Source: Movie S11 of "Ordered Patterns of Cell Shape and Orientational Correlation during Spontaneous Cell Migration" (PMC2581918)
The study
The authors film single Dictyostelium discoideum cells migrating with no chemoattractant, in vegetative (growing) and starved states. They trace the cell outline over time and test what the lipid kinase PI3K and the lipid phosphatase PTEN do in shape changes and movement.

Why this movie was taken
It is an example from the PI3K loss-of-function set, a vegetative cell of the pi3k1/2 null mutant (made in strain AX-3). The methods describe phase-contrast imaging with a x20 objective, background flattened, at room temperature (22 °C); no fluorescent marker is mentioned for these shape recordings. An agarose sheet was laid over PI3K-inhibited cells to keep them on the substrate. Single panel. The paper gives 1 frame per second for 500–600 s; the file has 600 frames. No clock or scale bar is visible in the frames supplied.

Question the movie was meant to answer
How does the outline of a vegetative cell lacking PI3K1 and PI3K2 change over time, and is there any regularity in those changes?

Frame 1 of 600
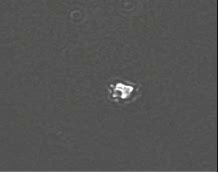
This is a single growing Dictyostelium amoeba crawling with no chemoattractant, so any shape change it makes must come from within. In such cells, Arp2/3-driven actin polymerisation pushes out pseudopods, while myosin II tightens the cortex at the sides and rear and retracts old protrusions. From other work, PI3K makes PIP3 in the membrane where protrusions form, which favours actin assembly, and PTEN removes it elsewhere. This mutant lacks PI3K1 and PI3K2, so its PIP3 should be low but probably not absent, because other PI3Ks remain. The test is whether protrusions still arise, and whether they follow one another in any order, when this loop is weakened.

At the start the cell is compact and angular, with several blunt corners and no single broad front or tapered tail, so its direction cannot be read yet. The corners may be small competing protrusions or places where the cortex is still attached and under tension; one frame cannot separate these. A round dark area near one edge could be a vacuole, perhaps the contractile vacuole, or the nucleus, or a deep indentation. Small spots beside the body may be thin extensions, though phase halos blur the true margin. No neighbouring cell touches it, so contact is not shaping its outline.

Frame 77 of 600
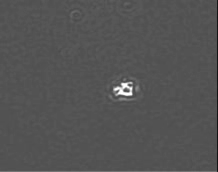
The mutant keeps reshaping its edge but barely moves its body, so protrusion is active without yet producing travel. For the first third of the interval it holds its blocky outline. It then remodels fairly quickly: the lower margin becomes broad and smooth while a lobe stands up on the opposite side, then that lobe flattens, the right side squares off with two corners, and the left side narrows into a short, notched projection.

With PI3K1 and PI3K2 missing, actin assembly evidently can still be started at several places, perhaps through Ras, the remaining PI3Ks or self-exciting actin dynamics. Because no extension becomes dominant, adhesion and cortical tension probably cancel the pushes. Too few changes have occurred to call an order.

The dark area first seen at the left shrinks as another appears on the right, and several are now present, so a single nucleus no longer explains them; vacuoles or thinner regions fit better.

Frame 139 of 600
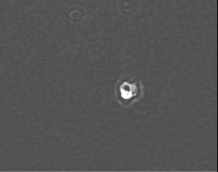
The mutant briefly organises itself into two unlike sides, then draws into a rounder shape. The notched left projection shortens first and is gone about halfway through, while the right side puts out two prongs that give way to a faint, ragged fringe. The left margin meanwhile becomes a smooth, thick crescent. This looks like a retracting rear opposite a thin, actin-driven front, with myosin II probably tightening the crescent; neither protein is labelled. The rear advances more than the front, so the body shifts slightly rightward but ends shorter, with only a narrow granular flap left on that side.

If this reading holds, losing PI3K1 and PI3K2 does not prevent front–rear asymmetry, but here the front does not convert it into sustained travel. Weak adhesion or partial rounding off the substrate could give the same compact form. The swap from left to right extension hints at alternation, but one swap cannot establish a rhythm. The single round dark area now visible could be a vacuole or a closed-over indentation.

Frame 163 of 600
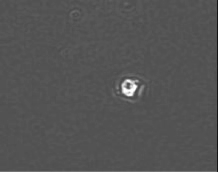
The mutant withdraws its right-hand flap and then tries a smaller extension beside it, so protrusion continues while the thick body stays compact. The granular flap merges into the body within the first third of the interval. A narrow spur then grows from the upper-right corner, and by the end it has shortened to a hooked stub as the right side below it straightens. Late on, small spots appear beyond the lower left, which could be fresh fine extensions or retraction fibres. The body meanwhile drifts upward and rightward by nearly a fifth of its length, which for this slow cell is real travel, although no extension leads it.

The spur arises next to the lost flap rather than opposite it, which weakens the earlier hint of simple left–right alternation. Actin may restart near a recently active site, while cortical tension, probably from myosin II, shortens the extensions.

The faint outer contour becomes more angular while the body changes less. It may be a phase halo, but it may also trace a thin spread margin, in which case earlier notes underestimated the cell's outline. The round dark area persists and moves with the body, favouring a vacuole or nucleus over an indentation.

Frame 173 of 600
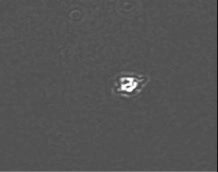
The mutant restarts the extension it was shortening: after little change at first, the hooked stub at the upper-right corner lengthens quickly into a thin, slightly wavy process. Actin assembly has probably been renewed at the same site, so a local memory of recent activity can apparently outlast a brief retraction even without PI3K1 and PI3K2.

As the process grows, the lower edge of the body draws upward faster than the upper edge rises, so the body becomes a little flatter, and a small knob joins its lower-left corner. The process and the knob lie along one diagonal, although the thick body itself is still nearly as wide as it is long. The knob could be an opposing protrusion or an attached rear point under tension. The body shifts upward by about a sixth of its length in only ten frames, its fastest movement so far. That shift follows the rising lower edge rather than the direction of the new process, so rear contraction, probably by myosin II, explains it better than pulling by the front.

The outer contour is drawn to a point around the new process, which fits a thin margin, although a halo would follow it too. The round dark area turns angular and a second opens below it, which weakens the nucleus reading and favours vacuoles or uneven thickness.

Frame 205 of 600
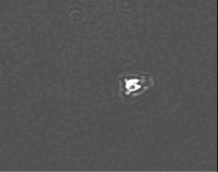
The mutant now lines up along its diagonal, with a front toward the upper right and a narrow rear at the lower left, and its travel turns from upward to rightward. After a brief pause, the body smooths into a slanted oval about one and a half times as long as wide and moves rightward by about a fifth of its width. The thin process forks, then broadens into a faint, patchy margin, probably a thin actin-rich sheet spreading from the same site. The lower-left knob rounds up and moves farther than the body does, so it was probably a rear point rather than an opposing protrusion; myosin II contraction and release of adhesion could both be pulling it in.

This suggests that a persistent protrusion can set a direction without PI3K1 and PI3K2, although it does not yet show a regular sequence. By the end a small corner appears at the upper left, so the polarity may already be loosening.

The right-hand dark area opens to the body's edge, favouring an indentation or thin region there over a vacuole; the lower one stays enclosed.

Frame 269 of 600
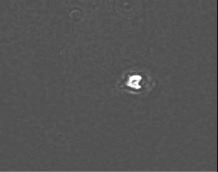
The mutant loses the polarity it had just gained: it finishes pulling in its rear and rounds up, while its right side keeps reshaping. The lower-left knob is absorbed early, and the upper-left corner becomes the tapered rear of a smooth teardrop about 1.7 times as long as wide, so that corner was not by itself a sign of failing polarity. The taper then shortens, probably through myosin II contraction, and a thin spur appears briefly at the upper right. It gives way to a faint patch, then two blunt arms around a notch, and the body ends almost as wide as it is long. Drift continues upward and rightward, by nearly a quarter of a body length, but at little more than half its previous pace.

Protrusion has now returned to this side several times, which favours local persistence over left–right alternation, although the intervals look irregular. Without PI3K1 and PI3K2, the side can be reused, but travel slows once the elongated shape is lost.

The dark area closes within the body, then reopens as the notch, so it is probably a thin region or fold between arms. A macropinocytic cup is possible but less likely, since in growing cells these two kinases are needed for PIP3 patches and most fluid uptake (PMC6304742).

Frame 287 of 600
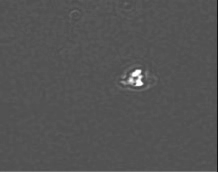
The mutant opens a new process on its left while the right side is still irregular, so activity now spreads to several sites instead of returning only to the right. A faint spot beside the lower-left body becomes joined to it early, and by mid-interval it is a thin process, which later thickens and looks split at its tip. The tip gains no reach as it brightens, so cytoplasm refilling a thin strand that was already there fits at least as well as new actin-driven extension. The body shifts upward by about a sixth of its length and the tip rises with it, which argues against a strand fixed to the substrate.

Late and faster, the upper lobe rises toward the upper right and a dark band nearly separates it from the rest, leaving a three-cornered body. The dark areas multiply and the left part loses brightness, so the cell is probably flattening and thinning as it spreads, though vacuoles cannot be excluded.

This weakens my emphasis on persistence at one side: without PI3K1 and PI3K2, sites can be reused or replaced. The opposite-side start again hints at alternation, but the spacing remains irregular, and the body moves upward with its rising lobe rather than toward the new left process.

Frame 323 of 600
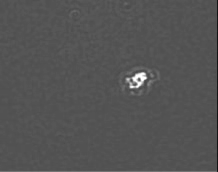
The mutant pulls back its new left process and shifts extension to the upper right, so the competition among sites settles again along its earlier diagonal. The left process shortens to a knobbed arm, then a blunt corner, while the nearly separate upper lobe rejoins the body by mid-interval. That lobe then broadens and leans rightward, and faint spots appear beyond it inside a bulge of the outer contour, probably parts of a thin actin-rich margin. Myosin II-driven cortical tension could be withdrawing the left side as the right extends, but neither protein is labelled.

The right–left–right succession strengthens the case for alternation without PI3K1 and PI3K2, though return to a preferred site explains it as well. The body mostly reorients, with little net travel.

The left part regains brightness, so the earlier thinning was at most temporary. Several enclosed dark areas remain and change shape, which fits vacuoles or folds between lobes.

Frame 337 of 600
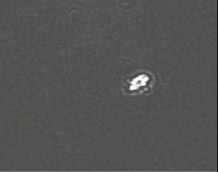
The mutant draws its left arm down to a thread and smooths into a slanted body, but the extension at the upper right does not take over as a front. The left arm thins steadily into a faint curved hook, as if its cytoplasm drains back into the body, probably driven by cortical contraction while the tip stays attached. The upper-right lobe becomes smooth and blunt; by mid-interval the spots beyond it are gone and the outer bulge has drawn in, so my reading of an extending margin there now looks at best short-lived. The body stays about 1.6 times as long as wide, so it is tidied rather than rounded.

Late on, two small spots brighten just off the lower-right edge. They could be new actin-driven extensions, which would move activity to a neighbouring site rather than the opposite side, but phase fringes could also contribute. The body slips downward by about an eighth of its length, away from the upper-right lobe, which also speaks against that lobe leading.

The left dark area opens outward as the arm thins, so it was probably a gap between arm and body; the lower one fills in, and only the central one persists, possibly a vacuole.

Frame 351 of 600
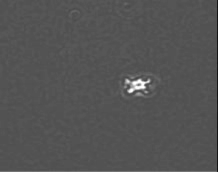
The mutant reopens the left side it had drawn down to a thread and turns its slanted body into a four-cornered, branched shape, about a quarter wider from left to right. The faint left hook thickens from the start into a solid arm. Actin-driven extension probably restarted there, although cytoplasm flowing back into an attached remnant would look similar. A cleft deepens between this arm and the lower-left lobe, while the upper-right lobe narrows to a thin, curved process with a faint patch beyond it, perhaps a thin margin. The body shifts down and to the left by about a sixth of its length, as the right lobe thins and the left side fills.

Late and faster, the left arm flares at its tip and the outer contour pinches above and below, as if two ends were competing for the same cortex and cytoplasm. Activity on both sides at once argues against strict left–right alternation without PI3K1 and PI3K2, though alternating dominance remains possible. The central dark area briefly merges with the cleft, favouring a thin region or fold over a vacuole.

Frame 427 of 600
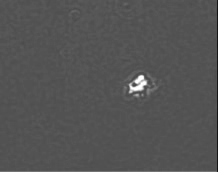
The mutant resolves its two-ended stretch by withdrawing both ends, then opens a protrusion on its upper side, across the former long axis. At first it lengthens and narrows, with the upper-right process reaching farthest about a third of the way through. The left arm and then that process shorten, and the body gathers and brightens, probably thickening as cortical tension pulls cytoplasm inward. A small spot above the body then grows and, late and quickly, becomes a thick lobe continuous with it. New actin-driven extension filled by cytoplasm fits best, though a raised fold is possible.

So neither competing end won. Without PI3K1 and PI3K2, the cell still cycles between elongation and compaction and can choose a new axis, which simple left–right alternation does not capture. The slanted final body also resembles its earlier diagonal, so a preferred axis remains possible. Net travel is negligible.

The dark area on the left appears where a notch lay between the new lobe and a left spur, so it is probably an enclosed gap or thin region rather than a vacuole.

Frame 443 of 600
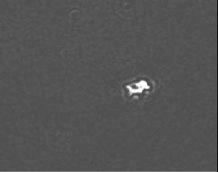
The mutant draws down its new upper lobe and stretches again along its old left–right axis, so the upward protrusion does not become a front. The lobe sinks steadily into the body. From mid-interval a short spur emerges on the right, where faint spots had lain, and thickens into a blunt arm as the left end sharpens to a point. Actin assembly has probably restarted at both ends while cortical tension flattens the upper side, though cytoplasm squeezed from the lobe could fill them equally well.

My suggestion that the cell could choose a new axis now needs qualifying: the choice was brief, and a preferred axis looks more likely. The nearly simultaneous ends again fit two-ended elongation better than strict alternation without PI3K1 and PI3K2, and travel stays slight.

The lower-left knob separates, then rejoins late as a leg, so a thin connection probably remained, perhaps at an adhesion. The left dark area persists but lengthens as its upper rim thins, favouring a gap or thin region.

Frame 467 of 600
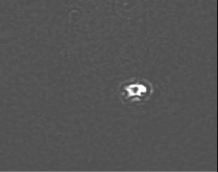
The mutant abandons its latest two-ended stretch and gathers into a compact dome, so this elongation again ends without a front. The right arm shortens into the rounded upper-right lobe early on, leaving a small hook beneath it, while the left point blunts. Cortical tension, probably from myosin II, could be drawing both ends in. The body drifts down and to the left by about a sixth of its length as it gathers, so uneven retraction moves it about as much as its protrusions do. The renewed left–right stretch was brief, so it is weaker evidence for a preferred axis than I suggested. Repeated stretching and compaction without PI3K1 and PI3K2 remains the clearest pattern, at uneven intervals.

From mid-interval the thin rim above the dark area thickens, leaves a notch beside the right lobe, then fuses into one smooth upper margin. Returning cytoplasm or new actin assembly could fill it. The dark area, briefly open toward that notch, closes again, favouring a thin region or fold over a vacuole.

Late on, the spot below widens into a faint crescent under the arched lower edge. It may be a thin extension, though a phase fringe would follow that edge too.

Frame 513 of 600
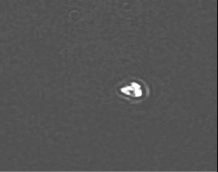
The mutant stretches again and then polarises toward the left: a small knob there fills into a thick wedge while the opposite side flattens and draws in. The knob appears at the upper-left end early, as the body slants toward the lower right, and stays small and dim while the right part rounds up. The cell meanwhile lengthens from about 1.4 to just over 2 times its width, one of its longest shapes. The knob then brightens, and late and faster it advances and broadens into an arm beneath a rising upper lobe. New actin assembly followed by inflowing cytoplasm would explain this delay, although pressure from contraction on the right could also inflate it, as in a bleb.

As the right edge retreats, the cell shortens again and the body shifts left by roughly a fifth of its length, undoing a small earlier slide to the right. This stretch therefore resolves with one end winning, and the protrusion is coupled to some travel. Left dominance after a rightward slant again fits loose alternation without PI3K1 and PI3K2, but the timing remains uneven.

The crescent below fades into the outer contour as the arched edge straightens, so it was probably a phase fringe. The central dark area shifts toward the lower margin, still favouring a thin region or fold.

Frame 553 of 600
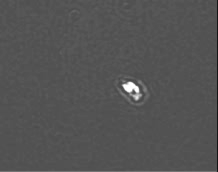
The mutant gives up its leftward polarity and stretches along a new diagonal, from upper left to lower right, so the last protrusion did not become a lasting front. The left wedge shortens first and the body rounds up. By mid-interval a lobe extends at the lower right, roughly opposite the lost wedge, while the upper-left end bulges. Each end briefly encloses a dark area within a thin rim, then late on the lower-right lobe becomes dim and patchy and a faint strip separates at the upper left. Thin, actin-rich margins at both ends would fit, but the dim lobe could also be a draining, attached rear.

Opposite-side succession again fits loose alternation without PI3K1 and PI3K2, but this axis crosses the earlier diagonal, which weakens my preferred-axis idea. Net travel is negligible, and the slight leftward gain is not continued.

The central dark area ends as a notch between the thick body and dim lobe, again favouring a fold or thin region; small macropinocytic cups at the ends remain possible.

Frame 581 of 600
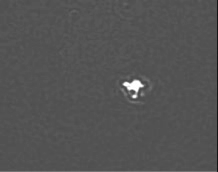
The mutant turns its two-ended diagonal into a three-armed shape, so neither end becomes a front and travel again stays small. The upper body squares off first, then by mid-interval draws out an upper-left arm and a right corner, which sharpens into a spur as a notch sets the left arm apart from the rounded upper lobe. Actin assembly is probably active at both sites, while the lower-right lobe narrows to a stalk ending in a compact, bright knob.

That narrowing makes a draining rear, still attached, likelier than the thin margin I suggested there, and myosin II may be pulling it in. Two upper arms opposite one narrowing end fit a split front better than strict left–right alternation without PI3K1 and PI3K2.

A dark slit opens in the upper body and closes by the end. A contractile vacuole emptying is possible, but its elongated shape suits a fold. The lower notch becomes enclosed beside the stalk, as gaps between arms have done before.

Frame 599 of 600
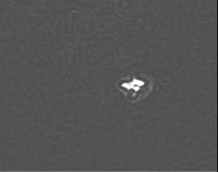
The mutant drains its lower stalk and stretches left to right, ending the movie with two competing ends rather than a front. The knob dims and shrinks almost in place while its link to the body thins to a faint thread, so cytoplasm is probably leaving an attached rear, which supports my draining-rear reading over a thin margin. The right spur thickens early into a blunt lobe and the left arm fills out. New actin assembly at both ends, or inflow from the stalk, could do this. A fine spur appears on top only at the end, too late to interpret.

A small dark spot opens in the body and widens steadily into a slit reaching toward the right edge. A filling contractile vacuole remains possible, but the shape favours a cleft between lobes.

Overall, without PI3K1 and PI3K2, the cell keeps making protrusions and repeatedly elongates and compacts, drifting in a slow loop that leaves it about two-thirds of a body length from its start. Its traced bright outline loses most of its resemblance to itself within about 25 frames and no clear repeat follows, so the alternation seen by eye is not a demonstrated rhythm.

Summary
This growing amoeba reshapes without a chemoattractant, so its protrusions arise from internal activity. Actin assembly probably pushes the edge out while myosin II and cortical tension pull it back; neither is labelled. In growing cells PI3K1 and PI3K2 make most of the PIP3 (PMC6304742), yet this cell without them protrudes throughout. Active Ras still forms travelling waves in cells lacking five PI3Ks (PMC6432713), so Ras could be starting the protrusions here.

Times are frame numbers, because the real interval is uncertain. The cell remodels almost in place for about 60 frames, then drifts in small steps of a tenth to a quarter of a body length. It has moved about two-fifths of a length by 163, regrows an upper-right process (163–173) and moves rightward by about a fifth of its width (173–205). It rounds up by 269, extends left, right and left again (269–351), and makes its longest two-ended stretch near 385. It opens an upper lobe by 427, stretches again near 449, gathers into a dome by 467, stretches near 500 and polarises leftward by 513. It takes a new diagonal by 553, becomes three-armed by 581 and ends stretched left to right. Its path bends back: it is farthest from its start near 384, by almost a body length, and finishes about two-thirds of a length away.

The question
The outline changes continually, and I find no clear regularity in it. Small arms extend, compete and retract, and the cell alternates between rounded (near 132, 274 and 581) and elongated shapes (near 226, 385, 449, 500 and 554). The last four of these stretches are 51–64 frames apart, but the earlier ones are uneven and the axis changes. The long axis swings one way (351–427), back by 467 and past that until about 565, so there is no consistent rotation. Activity often passes to the opposite side (269–351, 467–553), but sites are also reused (163–173) and both ends extend together (351–385, 443).

The traced bright outline agrees: its resemblance to itself falls to 0.3 within about 25 frames, and later repeats at the same place stay below 0.1. In the three wild-type growing cells filmed for the same study, the same measure takes about 40–80 frames to fall that far. The oscillating one keeps opposite ends extended together more strongly (0.8 against 0.3 here) and turns its long axis roughly at right angles about 250 frames later. A starved cell of this mutant decays as quickly (about 20 frames). Ordered shape persistence is therefore weaker in this cell, but one cell per condition, with different image contrast, cannot prove that losing PI3K1 and PI3K2 causes it. In starved cells elsewhere, this double mutant made split and de novo pseudopods much like wild type (PMC2668753), so the kinases are not needed to make pseudopods.

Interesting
Retracting arms can regrow at the same place: the upper-right stub at 163–173 and the left hook at 337–351. This could reflect lasting adhesion or local Ras or actin activity. I am moderately sure of the regrowth, unsure of its cause. Imaging Ras and F-actin reporters with interference reflection would separate these.

Two-ended stretches usually collapse without a winning front (351–427, 443–467), though the stretch near 500 ends with the left side winning. The ends may share limited cytoplasm or be coupled by cortical tension, or weak inhibition between them may be responsible. I am fairly sure of the pattern, but not that it is specific to the mutant. Parental and rescued cells under identical conditions, plus myosin II imaging or inhibition, would test this.

Dark areas in the body open to the edge and close again (205, 269, 467, 553). They could be folds between arms or, less likely, macropinocytic cups, since these two kinases are needed for most fluid uptake (PMC6304742); enclosed ones could be contractile vacuoles. My confidence is low, because phase contrast confuses thickness with structure. Confocal imaging with a membrane marker, fluid-phase dextran and a vacuole marker would distinguish them.

